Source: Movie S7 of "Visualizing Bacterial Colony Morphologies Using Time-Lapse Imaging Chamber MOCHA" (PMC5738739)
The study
The authors build a humidified chamber and a "double-decker" glass petri dish, in which a paper wick carries water from a lower dish to the agar in the upper dish, so that microbial growth can be filmed at the millimetre-to-centimetre scale for weeks without the agar drying.

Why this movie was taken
It is one of the example movies of colony growth. It shows Bacillus amyloliquefaciens (identified by 16S rRNA sequencing), first isolated from an agar plate kissed by an artist. The paper describes the layout as concentric colonies. A whole dish is seen from above on black cloth, with an ordinary digital camera; there is no fluorescent marker, so colours are those seen in visible light. Foil and tape cover the wick at the dish edge; a thermometer may be placed beside the dish. The general method is one picture every 10 min, played at 33 frames/s, at 22-25°C; the exact interval and total duration of this movie are not stated, and there is no scale bar. The medium is probably rich agar (not stated for this movie).

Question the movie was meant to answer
How do the size, shape, texture and colour of these Bacillus colonies change, if at all, during long incubation?

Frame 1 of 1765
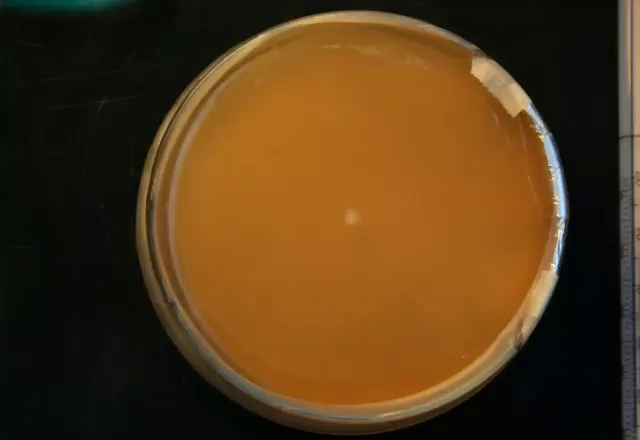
The system is *Bacillus amyloliquefaciens*, a rod-shaped, spore-forming soil bacterium, set on a wide, nutrient-filled agar surface. In this species and its close relative *B. subtilis*, flagellated cells can spread over wet agar with the help of surfactin, a lipopeptide that lowers surface tension. Other cells stay put and secrete exopolysaccharide and TasA fibres, which bind them into a biofilm that can wrinkle, and starved cells form dormant spores. A colony therefore expands mainly at its rim, where food and oxygen are fresh, while its older centre ages. The concentric layout described in the paper could come from alternating phases of spreading and settling, or simply from where cells were placed. The wick under the foil at the dish edge keeps the agar moist, so that slow changes can unfold over a long incubation without drying ending them.

At this moment the only clear founding population is one small, pale spot near the middle of the dish, probably the inoculum, perhaps with some early growth. The spot has no visible rings, wrinkles or spreading front. The surrounding agar carries no obvious colonies, although smaller inocula could be too faint to see. Nearly the whole nutrient supply is thus still unoccupied, but one frame cannot tell whether the cells are already dividing.

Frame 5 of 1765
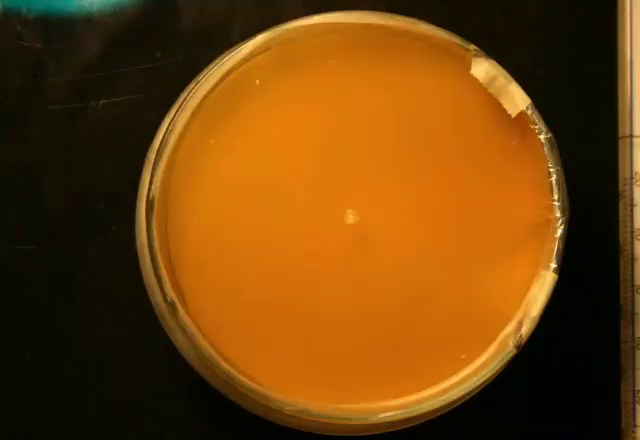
The central founding population has not visibly spread: the spot keeps essentially the same width, and neither a rim nor a surrounding film has appeared on the agar. If this movie follows the usual 10-minute interval, only about 40 minutes have passed. At room temperature that is time for perhaps one division at most, and cells newly moved onto agar often spend a lag period rebuilding ribosomes and enzymes before they divide. The bacteria may therefore be in lag or only beginning to multiply, and a dish-scale camera would miss such early growth.

The spot's edge and uneven surface look crisper, but the lighting changed and the view cleared across the whole dish, so this cannot be read as biofilm texture. The few tiny specks elsewhere all lie close to the dish wall, at a similar distance from the centre, as small extra inocula set in a ring would. They have probably only become easier to see, and they are not yet established colonies; sustained enlargement would be needed to confirm them.

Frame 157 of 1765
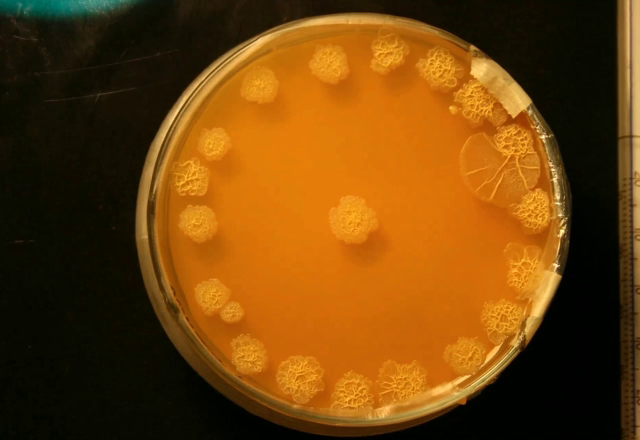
The bacteria have left lag and built wrinkled biofilms, in roughly a day if the interval is 10 minutes. The faint specks near the dish wall enlarged into a ring of colonies that emerged almost together around the central one within the first few hours, so the concentric layout is probably the inoculation pattern, not rhythmic spreading. Two late satellites, one at the lower left and one beside the upper tape, probably grew from stray cells.

The colonies first widened as thin, nearly flat discs, then folded into networks of ridges as they kept expanding. In *B. subtilis*, matrix-bound cells that keep growing while stuck to agar build up compression, and the sheet buckles, helped by local cell death; the same probably happens here. Colonies nearest the dish wall carry coarser folds than the central one, perhaps because moisture or agar depth differs.

Beside the wick, one already folded colony sent out a thin, smooth fan about 11 hours in, now wider than its parent and crossed by radiating ridges. Wetter agar may let cells slide or swarm there, but a matrix-poor mutant could look similar.

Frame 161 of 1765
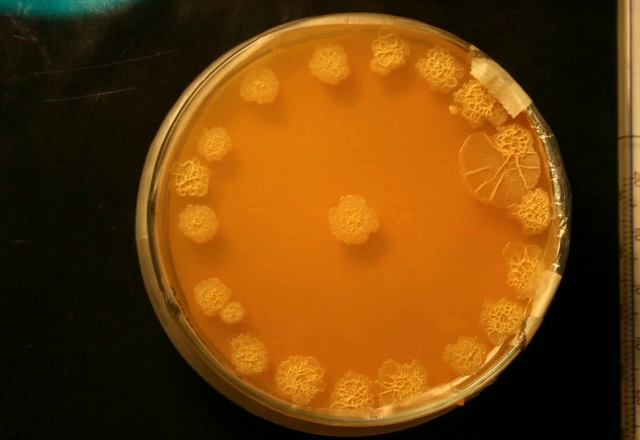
The colonies are still expanding, but only slightly over these few frames, about 40 minutes if the interval is 10 minutes. The central colony has widened by a barely measurable amount around its lobed margin, and the fan beside the wick has crept a similarly small distance onto open agar. The main ridges keep their pattern in both, so the older biofilm is holding its folds while new area appears at the edge. This fits growth concentrated at the rim, where nutrients are probably least depleted, with the matrix holding the interior together.

The fan's slow advance weakens the idea that it is swarming quickly now: in *B. subtilis*, an active swarm can cross millimetres of agar per hour. Slower sliding, pushed by cell growth and eased by surfactin, fits better, though an earlier burst of swarming or a matrix-poor variant remains possible. No new colonies have appeared on the open agar.

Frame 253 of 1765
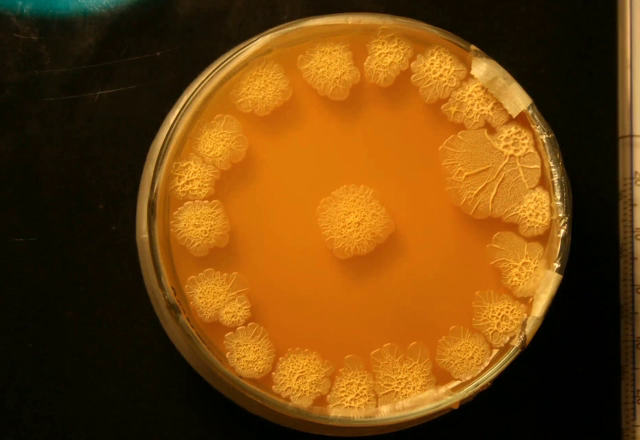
The biofilms are spreading steadily and feeding from the agar at their rims: the central colony has widened by about half, more than doubling its area, in some 15 hours at a 10-minute interval. Its rim has held or slightly raised its pace, so food is not yet visibly limiting there. The ring colonies push smooth lobes mostly toward the open middle, probably because neighbours and the wall leave less food or space elsewhere. The lobes crease after they form, consistent with thin growth that later thickens, makes matrix and buckles.

The fan advanced fastest early, then slowed to roughly the central colony's pace. Its main ridges persist while finer ones branch toward its margin and its surface roughens. This weakens my matrix-poor mutant idea and fits cells that slid out first, then settled into biofilm.

The satellite by the upper tape has been absorbed by its larger neighbour, whereas the lower-left pair touch but remain distinguishable. Contact therefore does not stop these probable kin, although physical merging does not prove that their cells mix.

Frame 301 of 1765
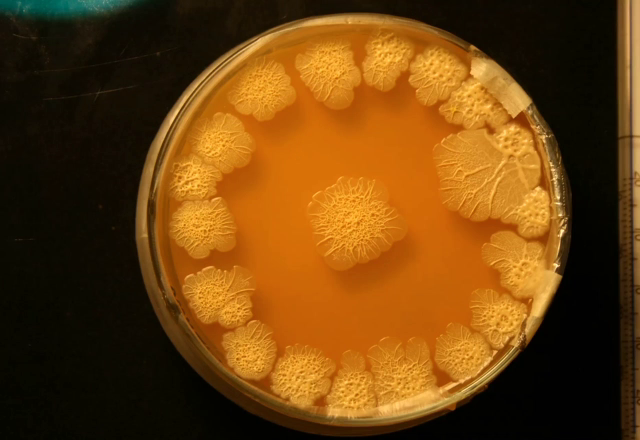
The central biofilm is now spreading fastest: it has widened by about a quarter, adding over half again to its area in roughly 8 hours at a 10-minute interval. Its rim is advancing faster than over the previous interval, probably because open agar still supplies it on every side. The ring colonies gain mainly toward the middle and barely along their flanks, which supports shared depletion or crowding there. The fan has fallen behind the central colony, advancing about half as far, so its head start came from an early burst rather than a lasting advantage.

The central biofilm has also changed its folding: a tangled core persists while radial ridges lengthen through the new outer belt. Radial folds relieve compression around the circumference, so the young sheet is probably squeezed mostly sideways. Smooth lobes lead at two corners, perhaps thinner or less matrix-rich. In *B. subtilis*, channels beneath such ridges carry liquid; any such role here is a guess.

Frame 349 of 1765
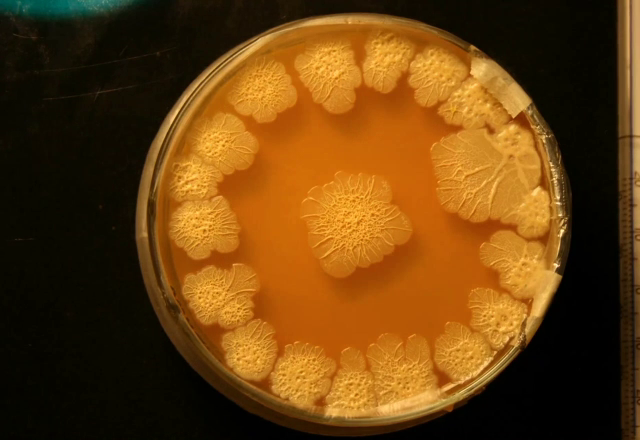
The central biofilm is still expanding, but its outward push is weakening. It has widened by about an eighth, adding roughly a quarter to its area in some 8 hours at a 10-minute interval, and its rim has advanced only about two-thirds as far as over the previous interval, with most of that gain early on. The fan's front has crept forward less as well, so the slowdown is not confined to one colony. A shared cause is likely, such as falling nutrients or a cooler or less wet agar surface, although open agar still surrounds the centre.

Slower spreading has not stopped biofilm maturation. The central colony's radial ridges lengthen with the rim, creases now enter its leading corner lobes, and those formerly smooth lobes are becoming finely roughened, probably as cells thicken the sheet and add matrix. The ring colonies still extend mainly inward and keep visible gaps from many neighbours. The softer folds beside the wick may only reflect condensation.

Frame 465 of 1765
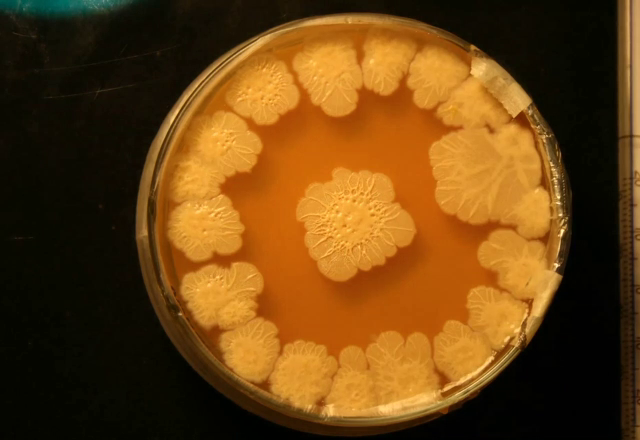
The biofilms have shifted from spreading to remodelling their older interiors. The central colony has widened by only about 7% in some 19 hours at a 10-minute interval, roughly a third of its previous pace or less, and the fan has barely advanced, so the shared slowdown continues although open agar remains.

Meanwhile the central colony's tangled core has lost its relief: the folds soften, a few pits persist, and a smooth plateau spreads outward while radial ridges nearer the rim stay sharp. Many ring colonies lose their folds too, with those near the wick and upper tape among the earliest. Because the centre loses detail while its own margin stays crisp, condensation alone, which I suggested for the wick side, no longer explains the softening.

The oldest, probably most starved cells may be lysing or releasing enzymes that loosen matrix; liquid or poly-γ-glutamate slime could instead be filling the valleys. Sporulation may accompany this, but these frames cannot show it.

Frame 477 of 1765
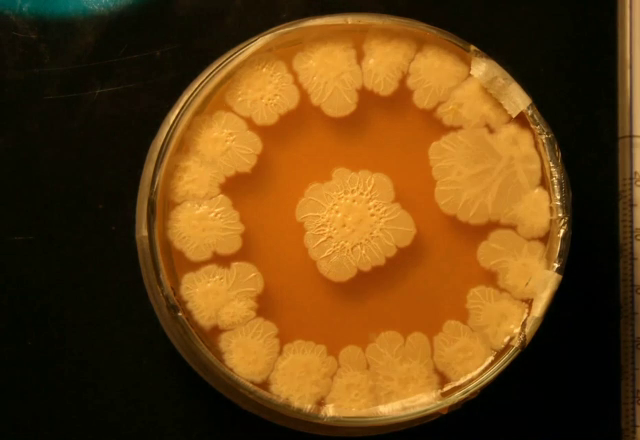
The old interiors of the biofilms are still losing their relief, while spreading has almost stopped. Over about two hours at a 10-minute interval, the central colony's margin has moved by no more than I can measure, and the fan's front looks unchanged. Yet several pits in the central core have become shallower or closed, leaving a smoother plateau bordered by a belt of pits and sharp radial ridges. The left-hand ring colonies also lose pits and fine folds from their middles, while creases nearer their edges persist.

This centre-first order fits a process tied to the age or starvation of the cells. The change is gradual, but quick beside the stalled rim, and the valleys level without the sheet visibly shrinking or tearing. That slightly favours filling or swelling by liquid or slime, perhaps poly-γ-glutamate, over matrix breakdown alone. Lysing cells could supply some of that fluid, so the two may act together; this view cannot separate them.

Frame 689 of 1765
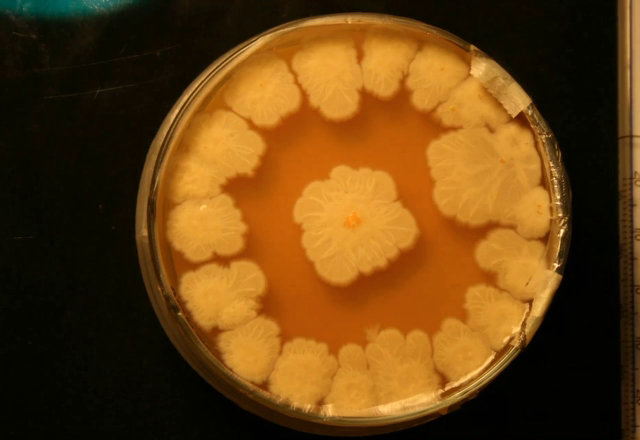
The smoothing has swept from the central biofilm's core almost to its rim: the pit belt closes and the radial ridges fade to low traces, mostly in the first half of the interval. The left-hand ring colonies follow. Margins now look softer too, so lid condensation may exaggerate the later loss of relief. Spreading is nearly stalled, with the central colony only about 4% wider in roughly 35 hours at a 10-minute interval.

After its core levelled, the central colony developed a small, deeply tinted patch in its oldest part, which then intensified and enlarged. Smaller specks in several ring colonies suggest a shared late-stage change. Starved cells there may be lysing into a clear patch that shows the agar, or releasing fluid. A pigment is also possible: *B. subtilis* makes iron-binding pulcherrimin, and its spores can brown.

One bottom colony sprouted a tiny feathery fringe, perhaps locally renewed motility or a variant.

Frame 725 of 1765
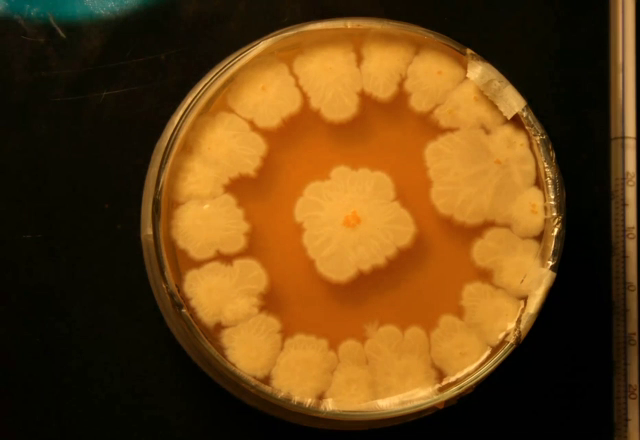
The biofilms have almost stopped spreading but continue to age internally. Over about six hours at a 10-minute interval, neither the central colony nor the fan gains measurable width once a slight shrinking of the camera view, by about 2%, is allowed for. Nutrients or moisture may be limiting expansion, although the cells need not be metabolically idle.

The tinted patch in the central colony's core fills in slightly, becoming more continuous, while the specks in several ring colonies and near the fan's base persist. They keep fixed places on the colonies from frame to frame, as features of the biofilms should. Their slow, localised development fits starvation-linked lysis, fluid release or pigment build-up, but still does not separate these. The remaining radial ridges look softer only from the moment the view changes, so these frames give no sign that they are really still fading.

The feathery fringe on the bottom colony has not visibly advanced, which argues against ongoing rapid swarming there; a brief earlier outgrowth or a slow variant remains possible.

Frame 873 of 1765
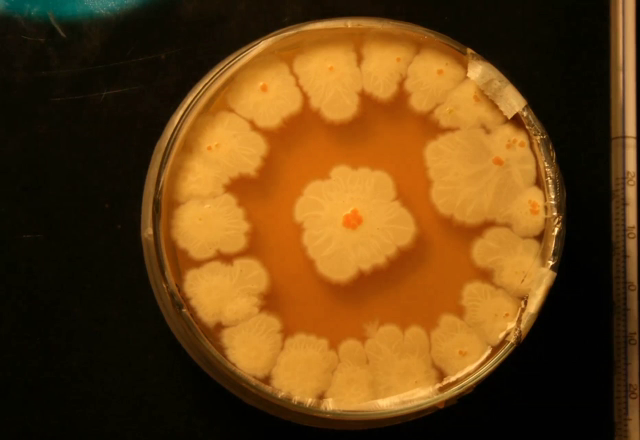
The biofilms are ageing internally at many separate sites, while their outer borders stay essentially fixed for about 25 hours at a 10-minute interval. The central colony's tinted patch gradually deepens and fills into a lobed cluster. Specks near the fan's base and in the wick-side colonies enlarge and multiply, and fainter ones become visible in several other ring colonies.

The patches favour older interiors and spare the fan's younger outer sheet, supporting a link to age or starvation. Yet several lower-left colonies show little or none despite emerging at about the same time, so local moisture, nutrients or sheet thickness probably also matter. The strongest patches now look more vivid than the bare agar, which weakens my clear-window idea and favours pigment or tinted fluid. Their rounded, clustered shapes could be merging droplets of fluid from lysing cells, but pulcherrimin-like pigment remains possible.

Low radial ridges persist near the central rim, so the smoothing has not erased all the folds.

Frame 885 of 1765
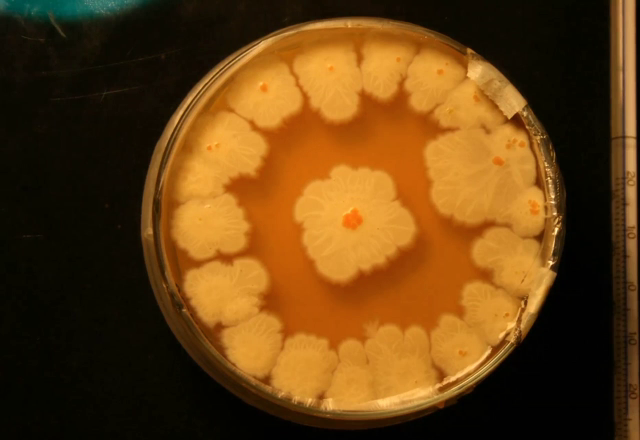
The biofilms are in a slow, nearly stationary phase: over about two hours, if the interval is 10 minutes, neither the central colony nor the fan gains measurable width, and the low radial ridges keep their pattern. The feathery fringe on the bottom colony has not advanced either.

The central colony's tinted patch may be slightly more continuous, its lobes blending together, but its outline barely grows, and the specks in the ring colonies keep their places and sizes. The patches therefore build up over many hours rather than in sudden bursts. That pace suits gradual pigment build-up or slow seepage from lysing, starved cells, and so does not separate the two. A pale glint at the patch's upper edge is a little clearer, which would suit a wet, raised surface, but slight lighting changes could also produce it. Any continuing metabolism or sporulation is invisible at this scale.

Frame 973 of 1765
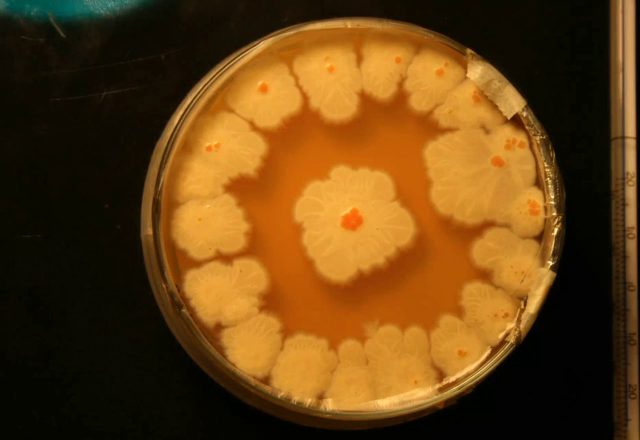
The biofilms keep ageing from inside while their borders stay put: over about 15 hours at a 10-minute interval, neither the central colony nor the fan gains measurable width, and the bottom colony's feathery fringe has not moved.

The tinted patches grow slowly and new ones arise. The central cluster fills out, the paired specks in the upper-left colony enlarge, and extra specks appear in some upper and wick-side colonies. The fringe-bearing bottom colony gains a distinct speck near the dish wall, so colonies that lagged can join later. Several lower-left colonies still show almost none, so local conditions probably set the timing.

The patch at the fan's base changes from angular to rounder as it grows, as surface tension would shape a drop. Together with pale glints beside the central patch and an upper-colony speck, this tips me towards tinted fluid beads, probably seeping from starved or lysing cells. Dissolved pigment could supply the tint, but its chemistry remains unknown.

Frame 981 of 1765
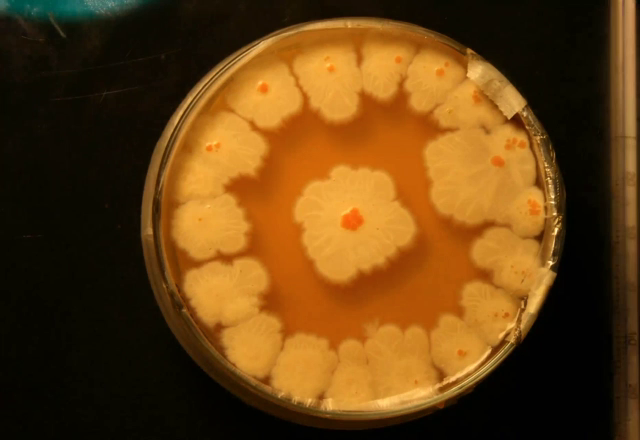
The biofilms did not visibly change over these eight frames, about 80 minutes if the interval is 10 minutes. The central colony, the fan and the feathery fringe keep their borders. The tinted patches keep their outlines to within the small flicker in sharpness and tone, so they are still developing over many hours.

The closely spaced patches in the fan's parent colony, beside the wick, stay separate, without running together or spreading over the surface. If they are fluid beads, as I favoured, the fluid is probably thick or held in place by the sheet beneath. In *B. subtilis*, the protein BslA gives biofilms a water-repellent coat that makes drops bead up, and a similar coat could pin them here. Pigment fixed in the matrix would stay put just as well, so this stability does not strengthen the fluid reading, and continued metabolism or sporulation remains invisible.

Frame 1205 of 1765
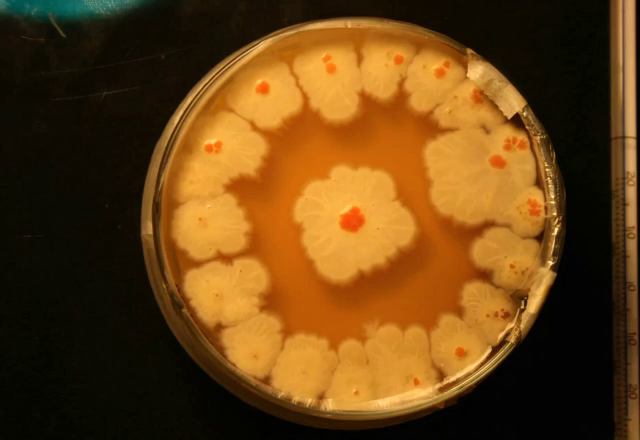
The biofilms are still ageing internally, and the late-stage change has now reached colonies that had lagged behind. Over about 37 hours at a 10-minute interval, the central colony, the fan and the feathery fringe keep their borders, while tinted patches slowly enlarge and deepen. The central cluster gains nearly a third in area and becomes rounder, several upper and upper-left patches at least double or nearly so, and the fringe-bearing colony's speck grows. Small specks become distinct in several left, lower-left and bottom colonies, usually well inside the sheet. Those colonies were therefore mostly delayed rather than unable to form patches, so local conditions probably set when the change starts.

Each patch begins as a point and grows in place, suggesting supply from the cells below. Pale glints sit on the same side of several patches, as light would strike domed, wet surfaces, which modestly strengthens the fluid-bead reading.

Beside the lower wick tape, a dark gap widens at the dish edge, and the nearby agar and colonies dim while those across the dish do not. The agar there is probably thinning or drying, so the black cloth shows through. That may make the wick-side patches look darkest, although concentrating pigment could contribute.

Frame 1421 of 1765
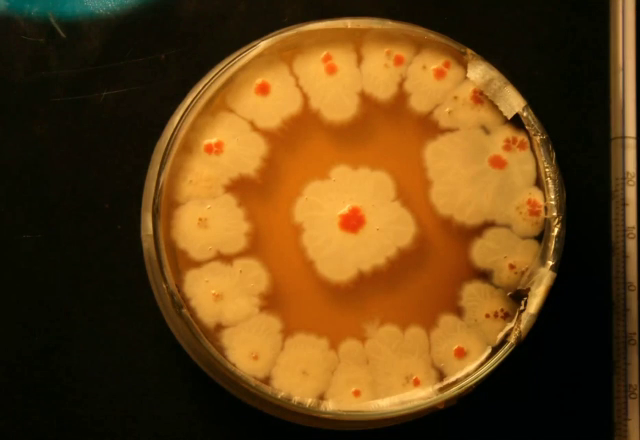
The biofilms are in late ageing within fixed borders, yet their tinted patches keep building up. Over about 36 hours at a 10-minute interval, the central colony, the fan and the feathery fringe hold their outlines. The central patch deepens in tint and gains about a tenth in area, more slowly than before, and the patch at the fan's base also slows. The upper and upper-left patches, however, enlarge by about 40%. If these are fluid beads, supply from the oldest cells may be dwindling, or evaporation may concentrate the pigment, while younger sites are still being fed.

The left-hand colonies turn single faint specks into small clusters, one bottom colony's speck roughly doubles, and the fringe-bearing colony gains a group of specks beside its first. The late colonies thus repeat the earlier pattern, which supports delayed onset. New specks appear separately beside old ones, so fluid or pigment probably emerges at many weak points in the ageing sheet rather than spreading from one source.

The agar and colonies beside the lower wick tape continue to darken while the opposite side stays steady, so that local change is not just lighting. The faint radial ridges on the central colony look softer, but the view itself varies in sharpness.

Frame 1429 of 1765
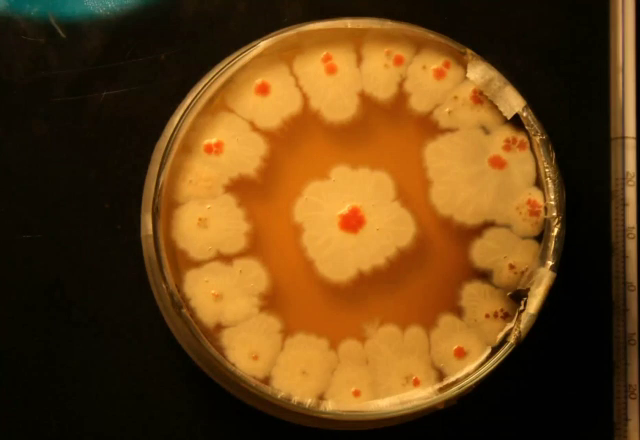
The biofilms did not visibly change over these eight frames, about 80 minutes if the interval is 10 minutes. The central colony, the fan and the feathery fringe keep their borders, and the faint radial ridges keep their pattern. No tinted patch grows, merges or appears beyond the slight flicker in brightness, so ageing continues, if at all, on a scale of many hours. Dormant spores and slowly metabolising cells would look alike here.

The fan's parent colony still holds its patches apart like petals, divided by narrow pale partitions that run roughly outward from a shared middle. Those partitions may be remnants of the old radial folds, with fluid or pigment collecting in the hollows between them. If so, the early buckling still shapes where late products gather, even though most of the relief has levelled. Separate outlets in the sheet could give the same pattern, so this remains a guess.

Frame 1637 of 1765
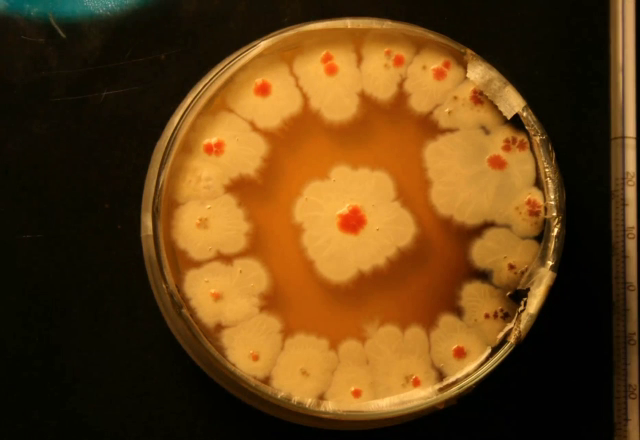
The biofilms keep their borders, but their interiors are not yet still. Over about 35 hours at a 10-minute interval, the central colony, the fan and the feathery fringe hold their outlines. The central patch gains about another tenth in area, the upper and upper-left ones gain roughly 15 to 25%, and young patches grow most: one bottom patch gains about half again and specks in two lower-left colonies deepen strongly. Whatever feeds the patches is still being supplied, mainly in the colonies that began late.

One small left-hand colony, which has no large tinted patch, changes differently. Its middle turns paler and greyer and develops new shallow folds and hollows, as if the sheet were collapsing, drying or being lifted by renewed growth. Because it happens in one colony between unaffected neighbours, haze cannot cause it, but its cause is unknown.

Low radial ridges remain faintly visible on the central and left-hand colonies, so some early buckling is preserved in the matrix. The petal-like patches beside the wick remain divided. The agar on that side darkens further, while agar on the far side does not, consistent with local thinning, drying or build-up of solutes.

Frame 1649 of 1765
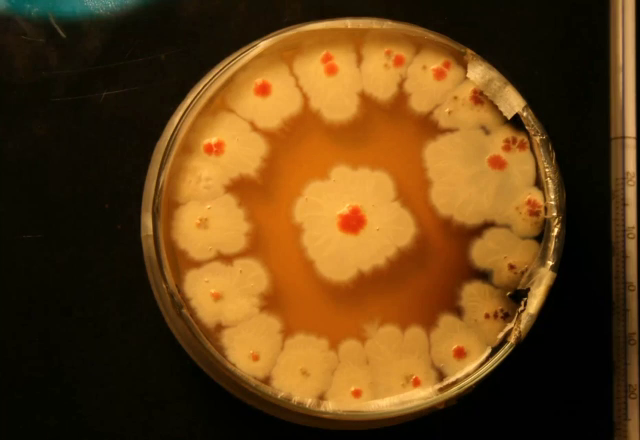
The biofilms did not visibly change over these twelve frames, about two hours if the interval is 10 minutes. The central colony, the fan and the feathery fringe keep their borders. The tinted patches neither grow nor merge measurably, the petal-like group beside the wick stays divided, and the puckered left-hand colony keeps its hollows. Any continuing growth of patches or folds is therefore slow, taking many hours, and dormant spores, dead cells and slowly metabolising cells would look alike here.

A passing haze hid the fine ridges and paled the patches, then cleared to show the same folds, specks and pale glints. Old matrix therefore still holds the buckled shape. Because the haze also veiled the cloth and thermometer outside the dish, this episode arose nearer the camera rather than in the lid, and brief losses of relief like this one say nothing about the biofilm. The early centre-first smoothing, with crisp colony margins, still needs a biological cause.

